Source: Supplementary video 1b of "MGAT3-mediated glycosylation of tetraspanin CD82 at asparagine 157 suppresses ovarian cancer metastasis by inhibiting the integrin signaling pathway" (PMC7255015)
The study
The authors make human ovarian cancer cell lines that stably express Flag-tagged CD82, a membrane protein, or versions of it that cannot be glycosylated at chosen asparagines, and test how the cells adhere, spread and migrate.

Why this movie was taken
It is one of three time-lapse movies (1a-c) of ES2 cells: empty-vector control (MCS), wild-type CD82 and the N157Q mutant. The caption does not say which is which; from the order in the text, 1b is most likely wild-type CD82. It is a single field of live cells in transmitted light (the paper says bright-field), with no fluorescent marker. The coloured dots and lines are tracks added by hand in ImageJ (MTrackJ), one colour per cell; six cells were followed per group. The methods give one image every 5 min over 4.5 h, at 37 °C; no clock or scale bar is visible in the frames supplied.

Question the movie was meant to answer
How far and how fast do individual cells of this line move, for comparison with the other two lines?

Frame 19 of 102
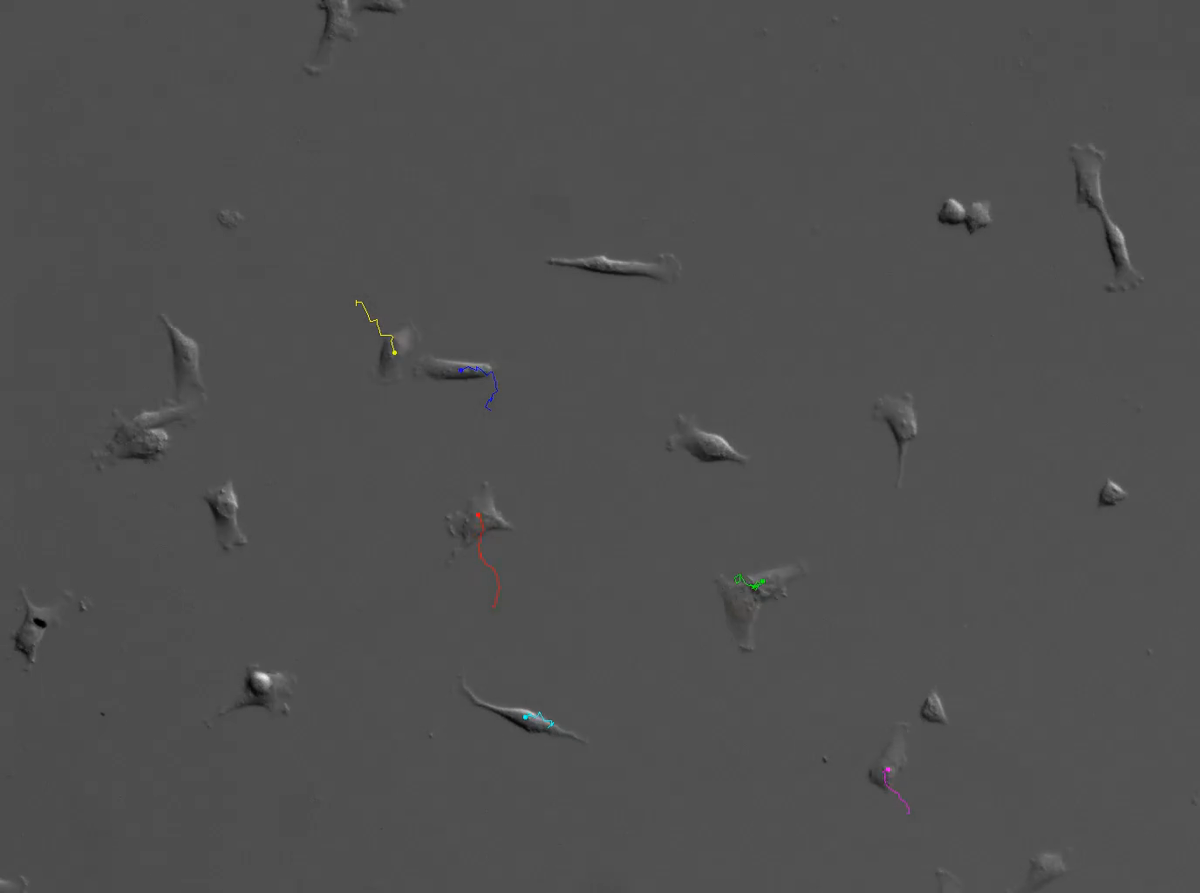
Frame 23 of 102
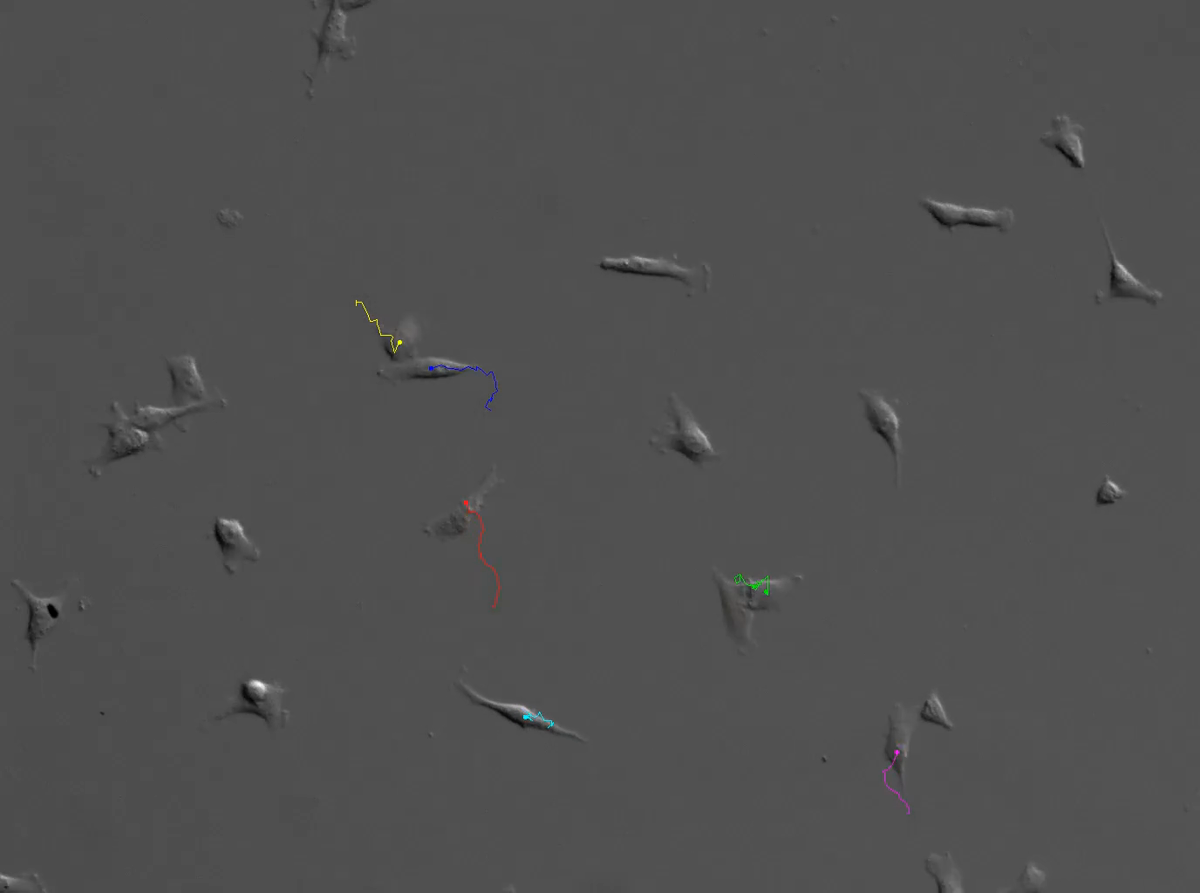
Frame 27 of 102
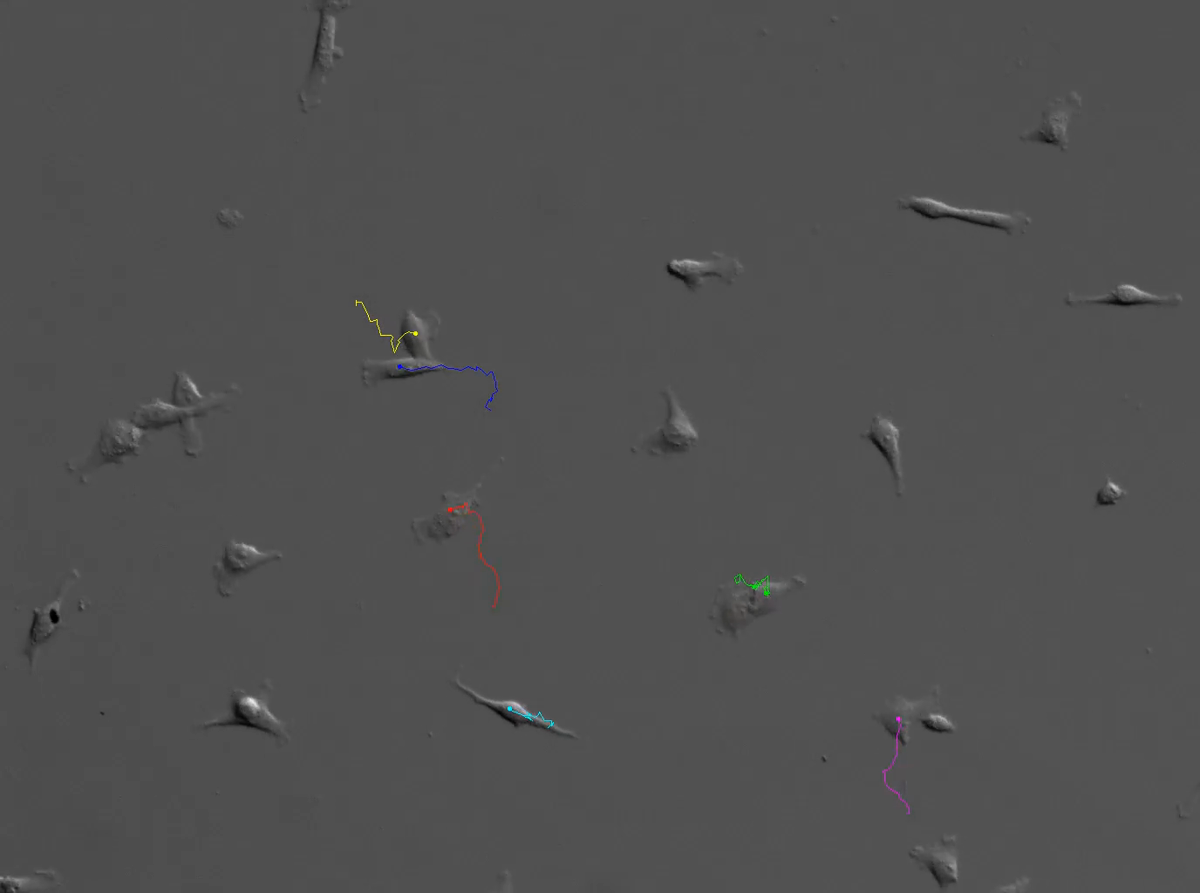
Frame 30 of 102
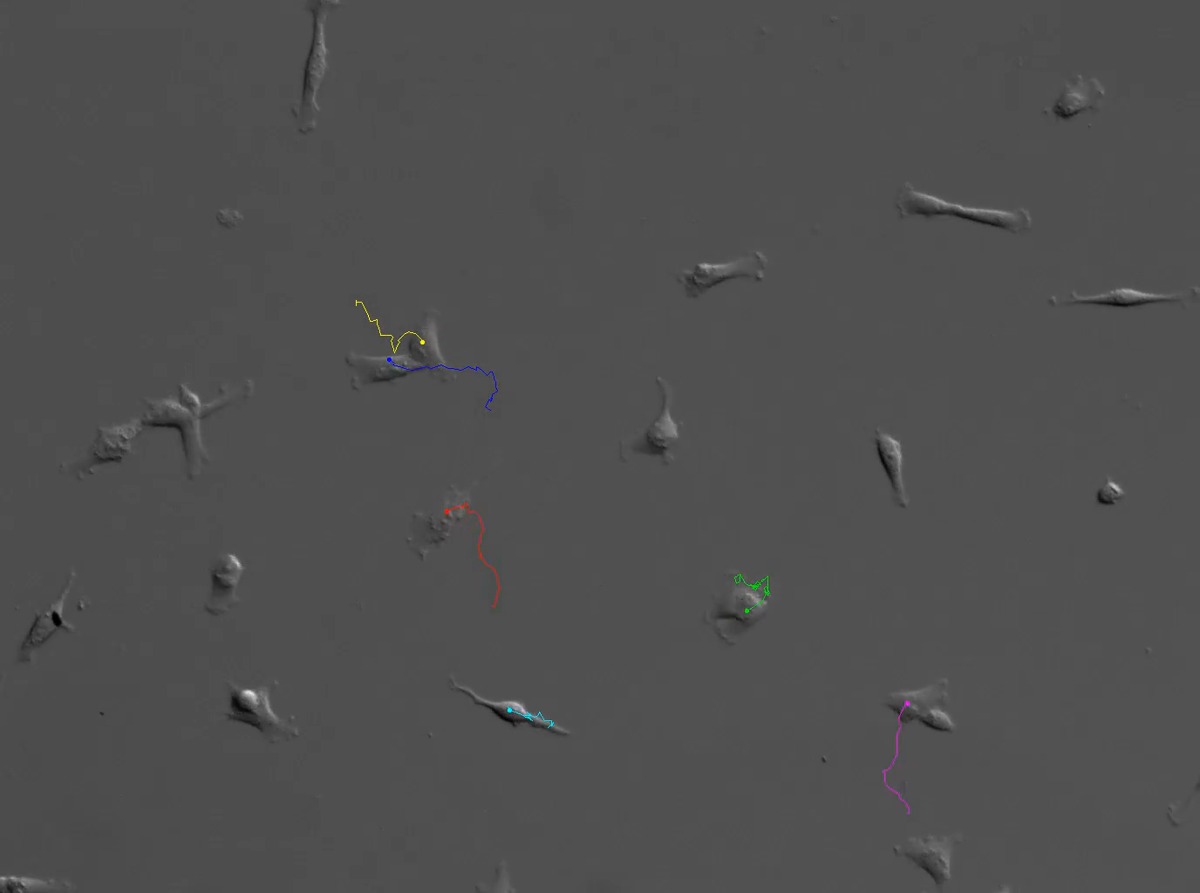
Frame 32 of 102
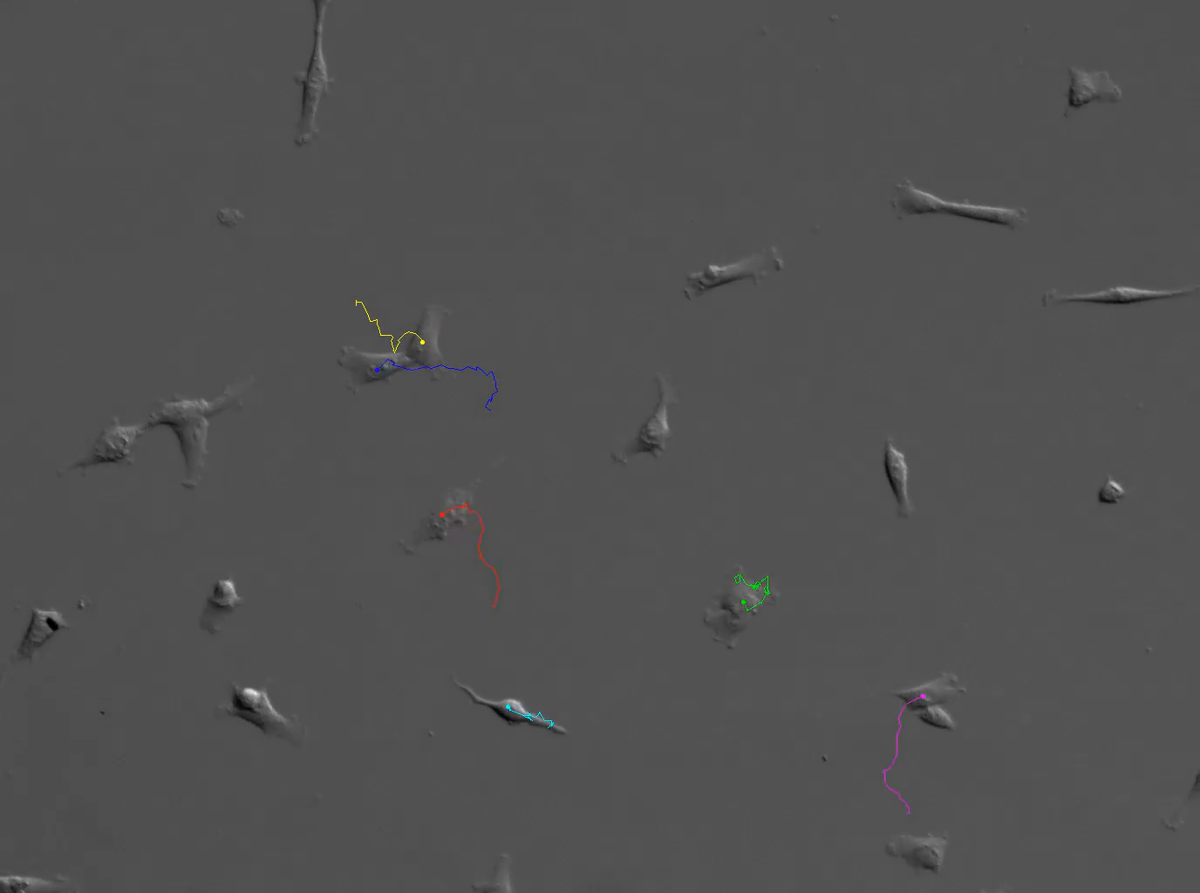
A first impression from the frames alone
A pair that cleaved and pulled apart may have merged back into one cell (late cytokinesis regression). The sphere cleaves at frames 17-19. The halves re-adhere and stretch into a dumbbell with ends pulling apart until about frame 32. The dumbbell then shortens to one triangular outline (frames 34-38), briefly shows two bodies across a crease (about 40-44), and is again a single outline at frame 45 and later. No second cell is seen leaving. Daughters normally pull their bridge until abscission; regression of an open bridge would give a binucleate cell. The shape sequence is seen; regression is inference, and overlapping daughters would look similar.

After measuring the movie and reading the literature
Dividing cancer cell's halves draw back together
After one ovarian cancer cell pinched in two, its halves stretched apart for about an hour, then drew back together and stayed under one outline to the end of the film; the pictures cannot tell two sister cells lying on each other from a division that reversed.

A cell that has pinched in two normally pulls its halves apart until the last bridge breaks. In this film of ES2 ovarian cancer cells with wild-type CD82 (supplement), one pair does the reverse. The cell rounds up, furrows at frame 17, spreads and stretches to about 137 px, shortens to 58 px by frame 40, and stays compact to frame 54, the last unique frame; the rest is a replay. No second cell leaves. The first reader's shape sequence is confirmed, in one pair.

Whether the division was undone cannot be told. Nuclei and membranes are unlabelled, and the substitute test, an internal seam score, failed to separate known overlapping sisters from ordinary cells. Where it leaned, at frames 51-53, it leaned towards a single cell.

My lead remains overlapping sisters. After the pair had looked like one triangle, two bodies appeared by eye at frames 40-44. The shortening was one-sided: the right end moved about 100 px, the left end hardly at all. And in one of four control pairs, in movie 1a, two sisters shared a triangular outline at frames 7-9 and later parted. That merger came before the dumbbell stage, so it shows that a merged outline is not fusion, but it is not the same sequence. A 1c pair also shortened briefly and then parted.

Against the lead: none of four followed control pairs collapsed for good. The focal pair had not parted 37 frames after cleavage, whereas two timed pairs parted after about 16-17. Its waist bottomed at about 15 px and reopened, while parting pairs thinned to 4-7 px. At matched length, however, two controls had waists about as wide, so this is not decisive.

The paper does not discuss division. Unremarked, its one CD82 cell in Figure 4B has two nuclear bodies joined by a thin DAPI strand in one actin outline. One chosen cell is not a rate, and CD82 cells of the SKOV3 line in Figure S3D look mononucleate. Silencing alpha5 integrin, a partner of CD82 in the paper, makes daughters fuse in another cancer line, and late regression 0.5-2.5 h after furrowing is documented in hepatocytes.

Judgement (inference): overlap about 55%, regression about 37%. Seen: one pair re-collapsing. Untested: its cause, whether nuclei share a cell, and any link to CD82. Counting nuclei per outline in fixed cultures of the three lines would settle whether it matters.

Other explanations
1. Late cytokinesis regression giving one binucleate cell, about 37%. For: no separation in 185 min; a waist that bottoms at about 15 px and reopens, while three parting pairs thinned to 4-7 px just before splitting; no clear seam at frames 51-53; and, as indirect support, the only CD82 cell in Figure 4B (n=1, fixed) has two DAPI bodies joined by a thin strand inside one actin outline. Against: two bodies by eye at 40-44; the waist is not decisive, since at about 130 px control 1a_F measures 17 px and 1c_A mostly 12-18 px at 113-146 px; a weak seam is also common in ordinary outlines and in a control pair known to be two cells (1a frames 70-71: 12 px), so it does not show fusion.
2. Cleavage never got far, about 3%. Against: two distinct lobes joined at a narrow neck at frame 18.
3. Artefact, splice, or an unrelated cell, about 5%. Against: continuous change, identical replay, no neighbour inside the outline. Compression does limit internal detail.
A chromatin bridge tethering the sisters could underlie either the lead or rival 1; untested.

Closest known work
Nearest, PMC11090133 (opened): human hepatocyte organoids complete ingression, then regress 0.5-2.5 h later into binucleate cells, shown with nuclear and membrane labels. Same: late timing (here shortening from about 80 min, collapse at about 115 min after furrowing). Differs: cell type, and labels prove the outcome. What would be left as new is only a possible example in ES2/CD82 cells, unproven.
PMC3742740 (opened): alpha5-integrin silencing in NCI-H460 cells on fibronectin makes daughters fuse in telophase. Same: an adherent cancer line and the integrin that the source paper links to CD82. Differs: a knock-down with controls.
PMC5823655 (opened): fibroblasts released from suspension have close nuclei that look regressed but mostly part later by traction; supports caution.
PMC3522597 (opened): CD82 blunts protrusion and retraction; passages read say nothing of cytokinesis.
PMC5412395, PMC4443816, PMC5058720: search abstracts only, not opened.

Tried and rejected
Internal seam score: does not separate known overlapping pairs from ordinary outlines (controls 12-55 px, others 8-41 px at the 10th-90th percentiles), so it cannot decide; where it leans, at frames 51-53, it leans against my lead. Integrated DIC relief as a mass proxy: rose from 112,000 in the round mother to above 250,000 in the dumbbell and fell to about 110,000, so it follows shape; discarded. Waist width as proof of an open bridge: overlaps with controls at equal length. 1c_A waist values at frames 36-40 caught debris or part of the pair and are not used. Counting nuclei in DIC: texture too coarse. The pair at far upper right (frames 9-24) was already two cells in frame 1, so no control. Division 1a_D entangled. Movie 2b not comparable. 1a holds 90 unique frames, not 54, so its minutes assume the same interval.

